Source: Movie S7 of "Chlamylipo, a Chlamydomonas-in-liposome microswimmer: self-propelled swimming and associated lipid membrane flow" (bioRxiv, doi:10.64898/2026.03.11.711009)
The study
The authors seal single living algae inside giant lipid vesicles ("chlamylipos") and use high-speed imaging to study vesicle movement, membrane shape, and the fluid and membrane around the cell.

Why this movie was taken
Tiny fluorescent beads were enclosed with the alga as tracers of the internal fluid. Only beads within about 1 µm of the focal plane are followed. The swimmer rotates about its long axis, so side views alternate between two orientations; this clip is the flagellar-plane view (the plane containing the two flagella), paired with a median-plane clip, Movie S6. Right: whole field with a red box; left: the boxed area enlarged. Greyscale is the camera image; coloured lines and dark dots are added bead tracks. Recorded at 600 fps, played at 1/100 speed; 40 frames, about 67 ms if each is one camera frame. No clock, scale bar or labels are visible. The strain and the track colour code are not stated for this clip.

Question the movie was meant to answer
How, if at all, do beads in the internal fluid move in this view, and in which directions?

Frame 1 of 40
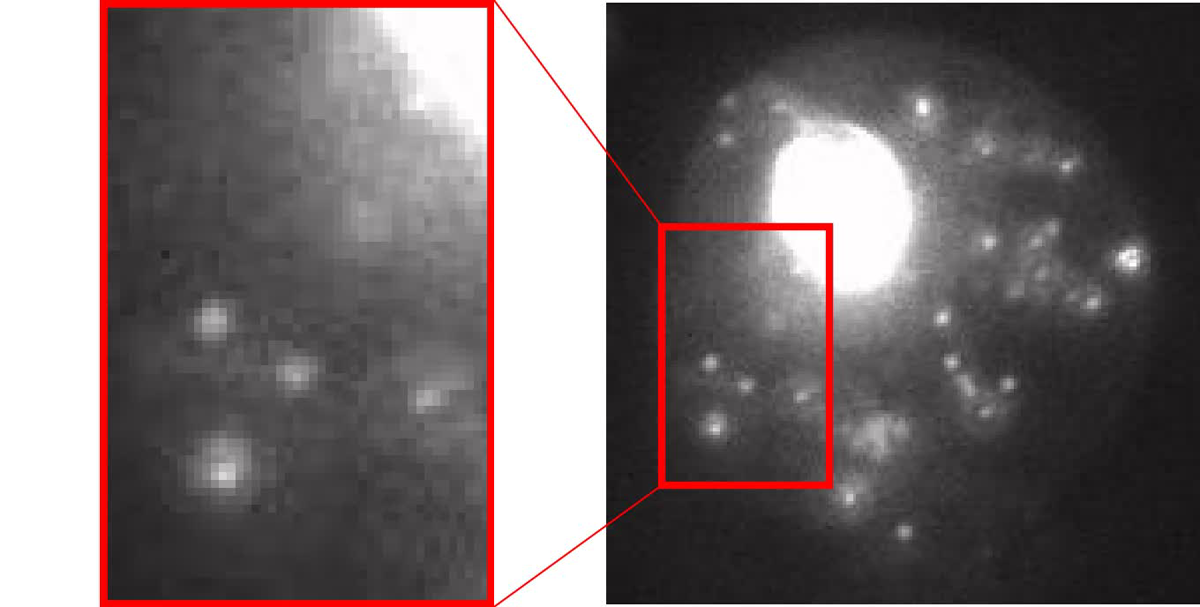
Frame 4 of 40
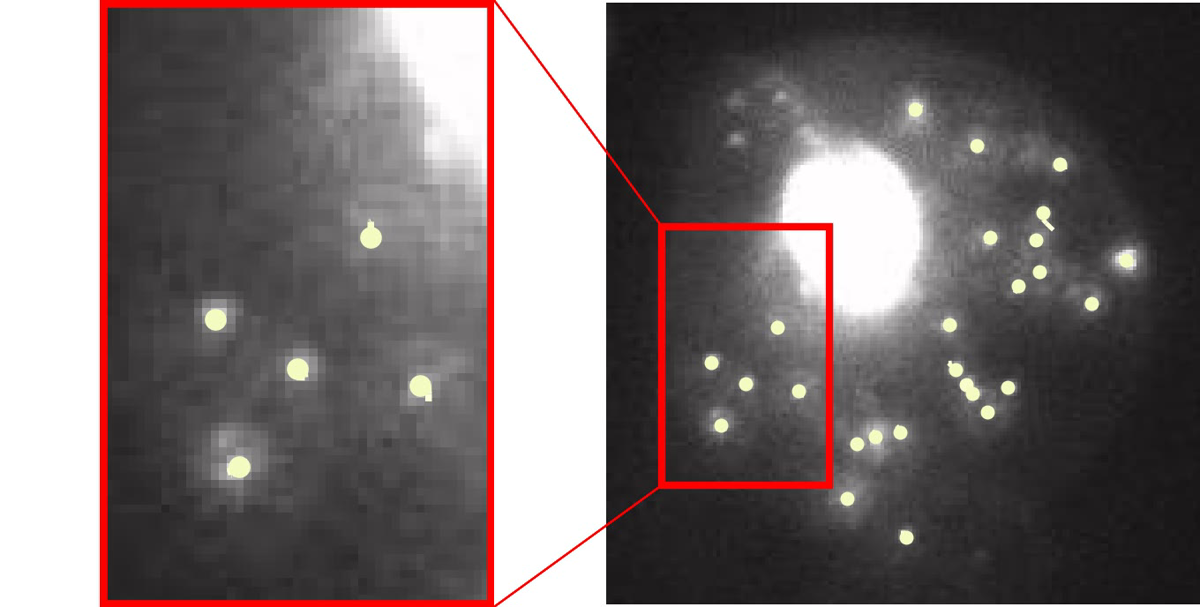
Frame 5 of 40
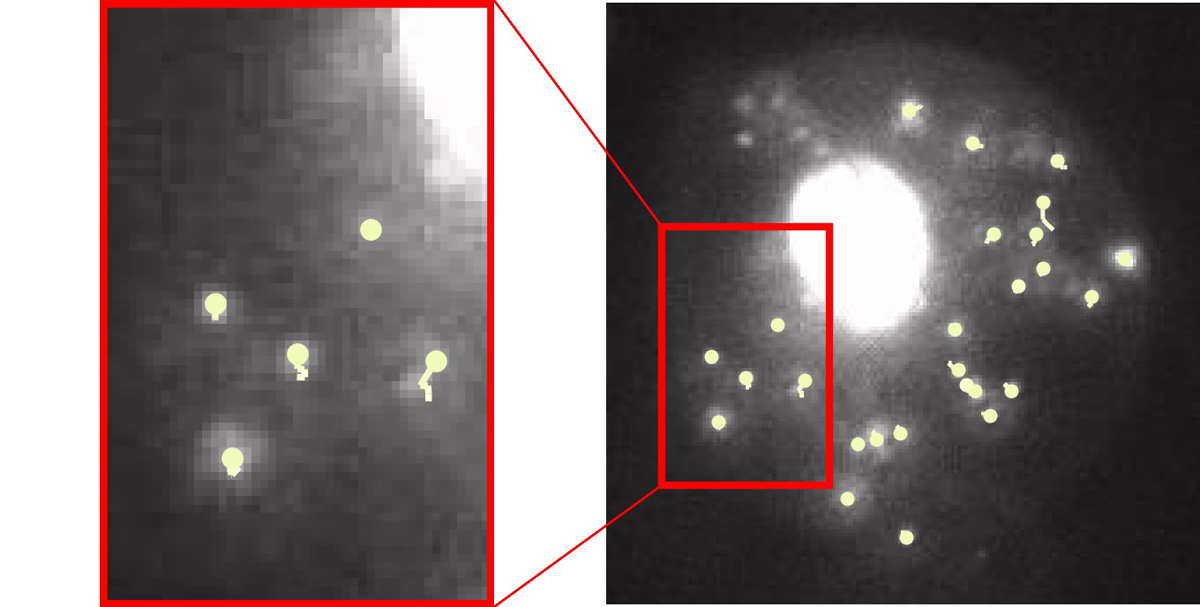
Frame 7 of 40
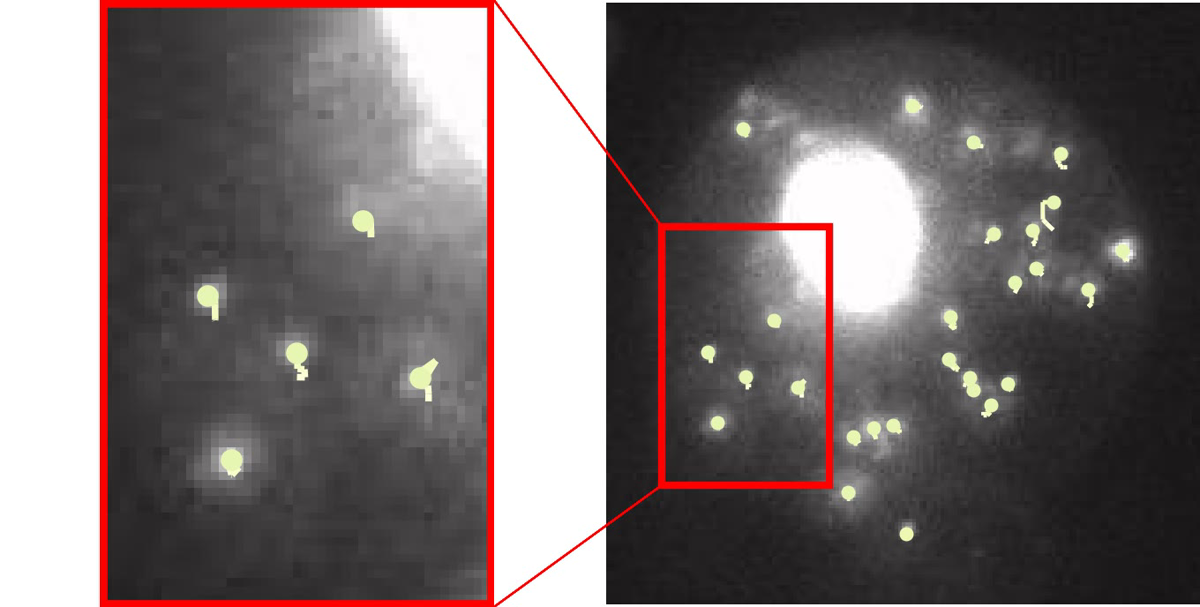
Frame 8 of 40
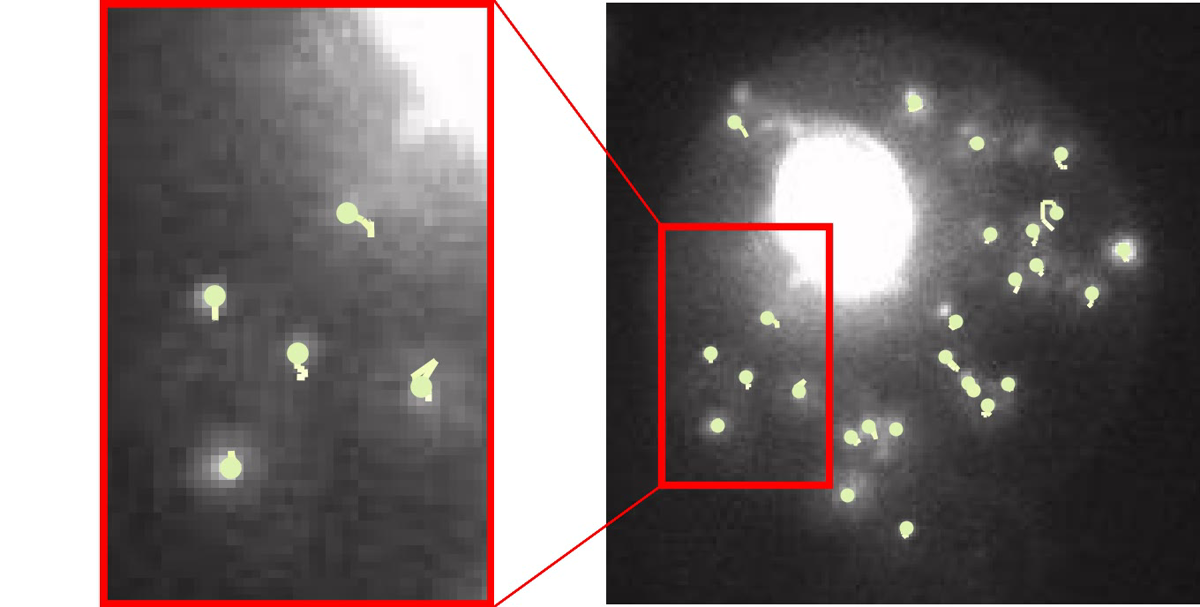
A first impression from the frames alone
Net flank transport in the flagellar plane runs toward the probable front. Seen: over about five cycles the flank tracks lengthen toward the near membrane. The outermost bead in the enlargement moves nearly two-fifths of a body length, while the farthest beads move less than a tenth, so simple vesicle drift is too small to explain it. Known: a breaststroke pushes fluid rearward beside the cell in its power stroke, and strong confinement between plates is reported to invert the usual vortices. Inference: these beads may sit in the outer, forward-returning limb of a flagellum-driven vortex, or the closed membrane may reverse the mean flow beside the body. A wrongly assigned front would remove the paradox.

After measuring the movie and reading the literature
Forward bead drift is probably the reported return flow
Beads beside the enclosed alga really do creep toward the swimmer's front in this clip, but the flow reverses about 80 ms later as the cell rolls; the paper already reports this, and the apparent paradox may come only from what its plane label means.

First, what could not be settled. The flagella are not visible in this clip, so which plane it shows is inferred, and the test I used for it worked on one flank only.

The forward creep itself is real. Of 22 bead tracks, 20 move toward the front after the vesicle's own 9 px drift is removed; the fitted rotation is zero. The outermost left bead travels 74 px, 0.43 of the 174 px cell body, and the rearmost 12-14 px. The front is the upper end: the vesicle swims that way, and beat-driven deformation is strongest there.

It is not lasting transport. In the raw one-second Movie S8 of the same vesicle, flow on each flank reverses about every 80 ms, six forward and six backward bouts, at about 6.4 Hz on the left, with a small mean over the second. In the paired m-view clips the left flank runs backward (S6 0/5 tracks forward, S9 0/4), and in the external f-view clip S10 forward (6/6). The right flank is clear in S7 (8/8) and S10 (11/12) but weak in S6 (3/7 forward) and S9 (3/9).

Why forward? A breaststroke pushes fluid backward where the flagella are, and in a closed vesicle that fluid must return elsewhere. If so, forward flow should come when the flagella point along the line of sight. I used membrane deformation as a stand-in for roll: front-pole deformation for edge-on flagella, side-edge deformation for flagella in the image. On the left flank 11 of 12 bouts have the predicted sign, two only just; on the right 7 of 12, which is chance. Left correlations are -0.61 (side) and +0.70 (front); right ones 0.07 and 0.43. The side index came from the left edge only and the axis is tilted. I therefore put the return-flow reading at about 65%.

The paper already has it. The Fig. 4 caption reports backward bead flow in the m-view and forward flow in the f-view, plots these tracks, and draws the f-view with flagella edge-on. The Discussion explains forward flow as return flow perpendicular to the flagella. But Fig. 5 and the Discussion use 'flagellar plane' for the plane containing both flagella and give it backward flow; the published version keeps this wording. That clash probably made the paradox. Fig. S4, cited for Movie S6, shows membrane domains instead.

Vortex inversion between plates (Mondal 2021) has another cause and is not needed. What remains is a label to fix and a frequency to check.

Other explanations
1) Outer forward limb of a vortex inside the true flagella-containing plane (about 17%). For: the label taken literally; the right-flank proxy does not oppose it. Against: the left-flank bouts (11/12) and the Fig. 4 drawing.
2) Tilt, precession or out-of-plane bead motion as the main cause (about 10%). For: the axis tilts; S6 fits an apparent -4.7 deg in-plane rotation, after which left stays 0/5 forward and right is 2/8 forward. Against: S7 fits 0.0 deg rotation and both flanks move forward together.
3) Closed membrane reverses the mean flow beside the body (about 5%). For: inversion is known between plates. Against: the sign flips each half-turn in an unchanged vesicle, with little mean over 1 s.
4) Vesicle drift, wrong front or overlay error (about 3% together). Against: 9 px drift against 74 px; swimming direction; overlay-free optical flow in S8 has the same sign in both windows on both flanks.

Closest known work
PMC13333194 (opened, passages): published version of the source, same flow, caption wording and explanation; nothing about the flow itself is left as new. PMC8758135, Mondal 2021 (opened, passages): Chlamydomonas between rigid plates shows inverted beat-averaged vortices because wall friction balances thrust; differs in geometry and cause and has no reversal with roll. PMC8860840 and PMC7892747 (search openings only): theory of a squirmer inside a drop. Left over: only the label clash and the 6.4 Hz value.

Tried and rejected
Vesicle translation and in-plane rotation (0.0 deg) as causes of the S7 drift: rejected. Wrong front: rejected from swimming direction. Overlay error: rejected by overlay-free S8 flow. Beat-band amplitude as roll marker: unclear. Front-minus-side index per bout: left 11/12, right 7/12, so the plane claim is not established for the right flank. Net forward transport over 1 s: not supported. No Stokes model run; no non-beating bead control exists among the listed movies (S1, pf18, by its caption shows no beads; not opened).

